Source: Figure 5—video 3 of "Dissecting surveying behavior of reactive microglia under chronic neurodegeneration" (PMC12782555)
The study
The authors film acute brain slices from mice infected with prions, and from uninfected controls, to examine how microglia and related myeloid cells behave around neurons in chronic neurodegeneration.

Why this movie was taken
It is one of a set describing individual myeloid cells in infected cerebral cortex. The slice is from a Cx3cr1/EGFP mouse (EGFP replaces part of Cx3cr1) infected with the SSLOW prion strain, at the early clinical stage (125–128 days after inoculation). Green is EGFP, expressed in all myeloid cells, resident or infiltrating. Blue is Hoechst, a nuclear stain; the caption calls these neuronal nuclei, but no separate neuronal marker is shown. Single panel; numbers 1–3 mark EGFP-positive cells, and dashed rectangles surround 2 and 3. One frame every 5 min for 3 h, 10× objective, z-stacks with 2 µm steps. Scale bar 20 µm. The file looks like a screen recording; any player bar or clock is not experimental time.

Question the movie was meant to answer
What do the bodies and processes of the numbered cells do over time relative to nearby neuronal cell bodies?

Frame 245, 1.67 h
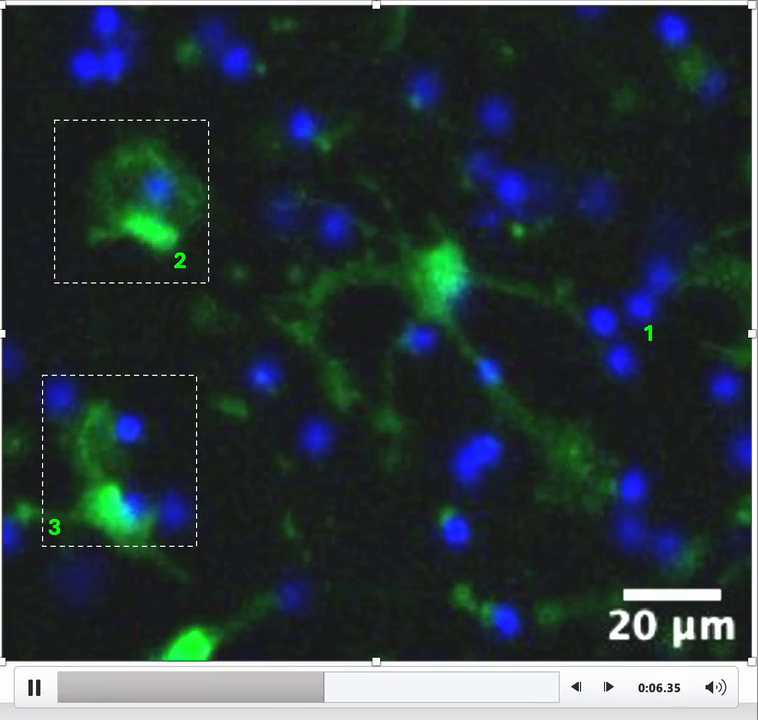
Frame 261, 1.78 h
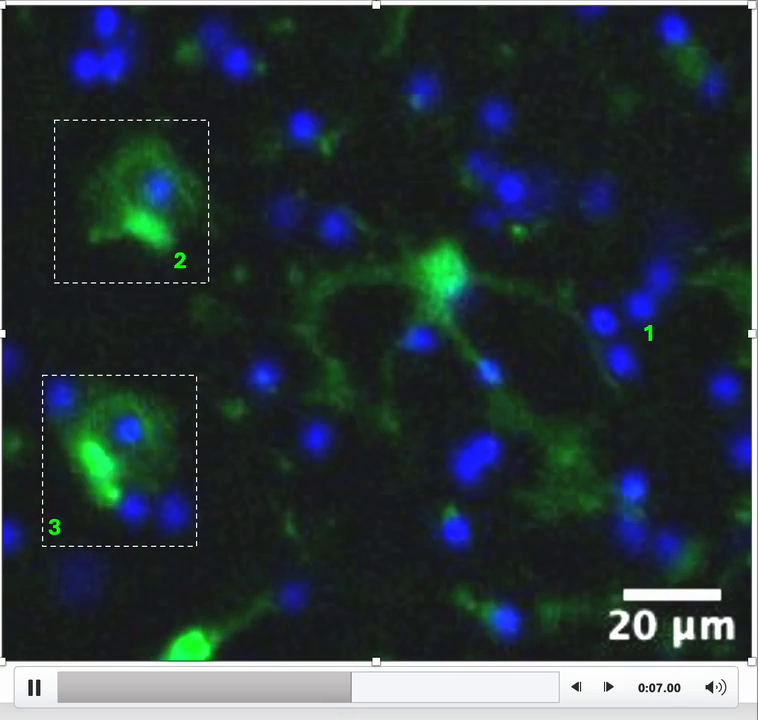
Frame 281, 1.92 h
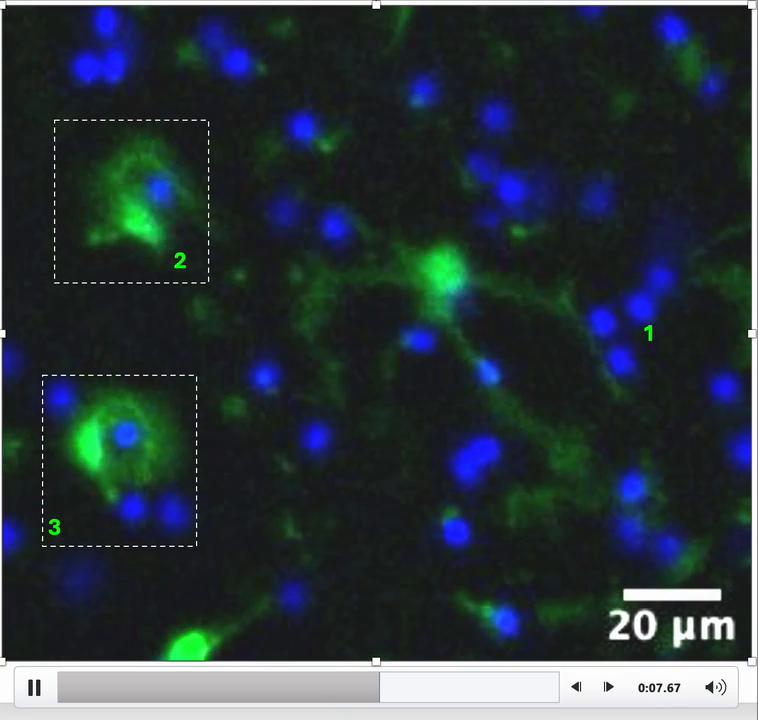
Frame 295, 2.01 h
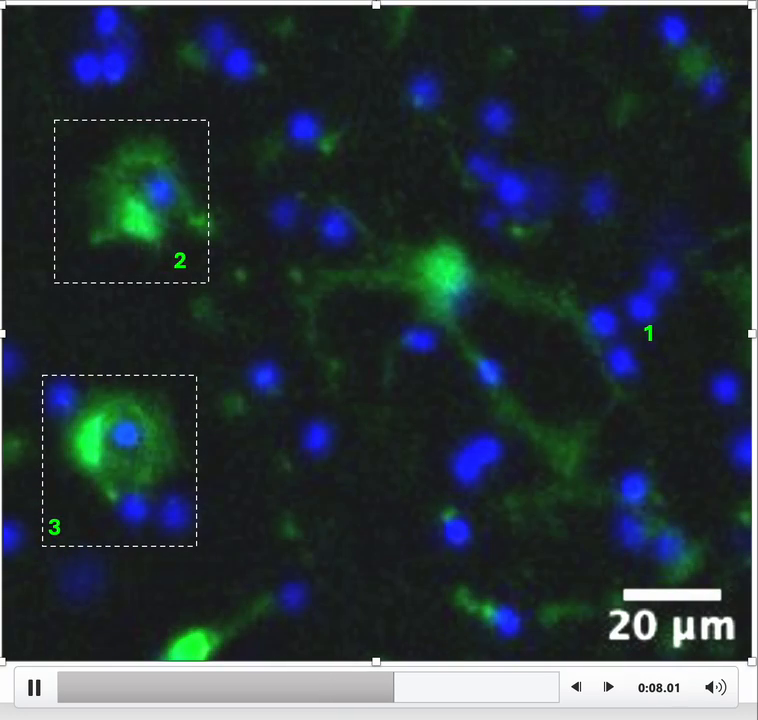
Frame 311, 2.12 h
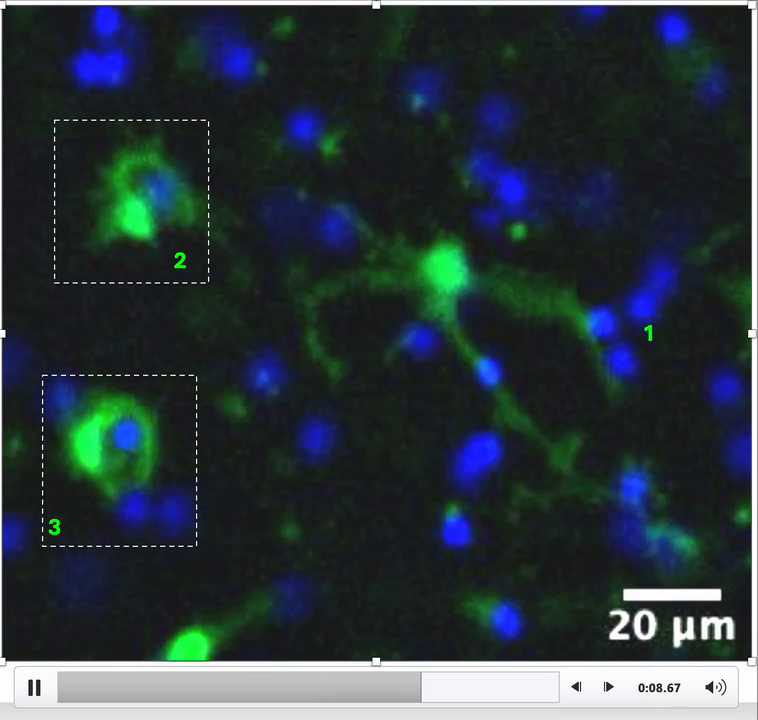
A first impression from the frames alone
Cell 3 goes through a full cycle of fast envelopment, holding and unwrapping in about an hour. Frames: a thin process (1.62 h) becomes a curved lamella (1.67 h), then a veil around most of the nucleus by the next image (1.71 h), so most of the perimeter is covered in roughly 5 min. The body follows. The ring holds until it opens near 2.48 h, about 11 images or 55 min later, and the cell contracts to one side with the nucleus still present. Earlier notes describe the stages, but not as one timed episode with rapid assembly and a defined lifetime. Inference: this resembles a phagocytic cup that does not close, or a reversible inspection programme. Whether the neighbour changed or was trimmed is unknown.

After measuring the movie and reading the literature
Brain immune cell wraps a neighbour, then lets go
In one prion-infected brain slice, one microglia-like cell spread a thin sheet around a neighbouring cell within about 10–15 minutes, kept it nearly surrounded for about 50–55 minutes, and then pulled back to one side, a behaviour the authors already describe for this very cell.

Whether cell 3 enclosed its neighbour in three dimensions, and whether that neighbour is a neuron, cannot be tested in this flat recording without a neuronal marker. In projection, one cell does wrap and then open around one nucleus, and this survives measurement.

The recording contains 36 images five minutes apart. The target nucleus had no EGFP around it at 80-85 min. A process reached it at 90 min; EGFP then covered 36, 89 and 100% of directions at 95, 100 and 105 min. A stricter threshold gives 26, 58, 88 and 99%, so 10-15 minutes is fairer than five. The bright body, with its own dim nucleus, slid alongside afterwards. The far lower-right wall faded from about 155 min, and by 170 min a 120-degree sector was open. The hold is thus about 50-55 minutes. The target nucleus kept its size and Hoechst brightness. Release was not complete: at the last image the cell still touched the nucleus and covered 64-78% of directions.

The one abrupt field-wide brightness change falls at 130 min, mid-hold, so it explains neither assembly nor opening, although the ring looks sharper from that moment. A bare nucleus stayed at 0-7% by the same measure.

The timing does not generalise. Of five wrapping events measured, only cell 3 rose this fast and only cell 3 opened. Cell 2 took about 45-55 minutes and still had 83-93% coverage at the end, although it visibly contracted; the three nuclei in Figure 5 videos 4 and 5 took nominally 50 to 120 minutes and stayed covered. Full cycles were found in 0 of 4 other movies; wrapping in 2 of 4. In the uninfected slice 6 of 102 tracks tripped the detector; two inspected were not wraps, four were not inspected.

The authors already report the behaviour. The caption says cells 2 and 3 envelop a soma and retract after near-complete envelopment, and the Results say full envelopment often reverses without phagocytosis. Figure 4c shows another approach-envelop-retract sequence, and Figure 8b a time-stamped cell enveloping two somas in turn. What remains is one cell's minute-by-minute curve.

Mechanism is untested. Zebrafish microglia abort about 40% of attempts on apoptotic neurons, while fixed prion tissue shows neurons surrounded by microglial bodies rather than pseudopodial cups. Without phosphatidylserine, actin or neuronal membrane labels, an abandoned cup and a benign inspection look alike. The finding is real, ordinary for this paper, and already in it.

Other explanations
Mechanisms within the best explanation: (1) aborted phagocytic attempt, about 30%: for, rapid lamella and ring, and aborted cups including released ones exist in zebrafish microglia; against, no apoptotic or phosphatidylserine reporter, body-led wrapping, different time scale. (2) Surveying contact without intent to engulf, about 50%: for, the authors' view and the move between nuclei; against, nothing here separates it from (1). Rivals to it: (3) flat sheet above or below the soma, about 10%: for, tp21-25 look veil-like with EGFP over the nucleus, and the sharp ring appears only at the tp26 step; against, ring with darker lumen at tp26-30. Full z-data would decide; not available. (4) Focus, drift or splice artefact, about 2%: checks count against it. (5) Trimming or transfer of target membrane: cannot be tested; no clear nuclear change.

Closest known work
Nearest: PMC12782555 (opened): same movie and cell, same envelop-then-retract statement, and a time-stamped sequential example in Fig 8b; left as new is only the per-event minutes for this cell. PMC11601909 (opened by passages): fixed prion tissue, partial envelopment, few fully engulfed, microglial somas rather than pseudopodial cups; no live timing in the passages read. PMC9674339 (opened by passages): live zebrafish microglia, about 40% of phagocytic attempts on apoptotic neurons aborted, including cups released again; differs in target, species and time scale. PMC13365027 (opened by passages): aged microglia, mobile without more envelopment. PMC12157537 (preprint of the source; listing only).

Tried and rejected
Repeat timing: tested on four other wrapping events; none shows the same fast rise and none opens. Cell 2, which the caption says retracts, still has 93% (>60) or 83% (>80) coverage at the last image, so my measure does not confirm its unwrapping, only a visible contraction to one side. Fig 5 video 5 has 46 image steps for a stated 3 h, and video 4 has 40, so minutes there are nominal. Focal or display step as cause of opening: rejected (tp26 versus tp31-34). Coverage alone does not prove wrapping: it flags nuclei under or beside EGFP bodies, including 6 of 102 uninfected tracks, four not inspected; in Fig 5 video 4, three of five hits started covered and the two inspected were bodies or processes. My first nuclear tracker locked on to the lower neighbour and was replaced.

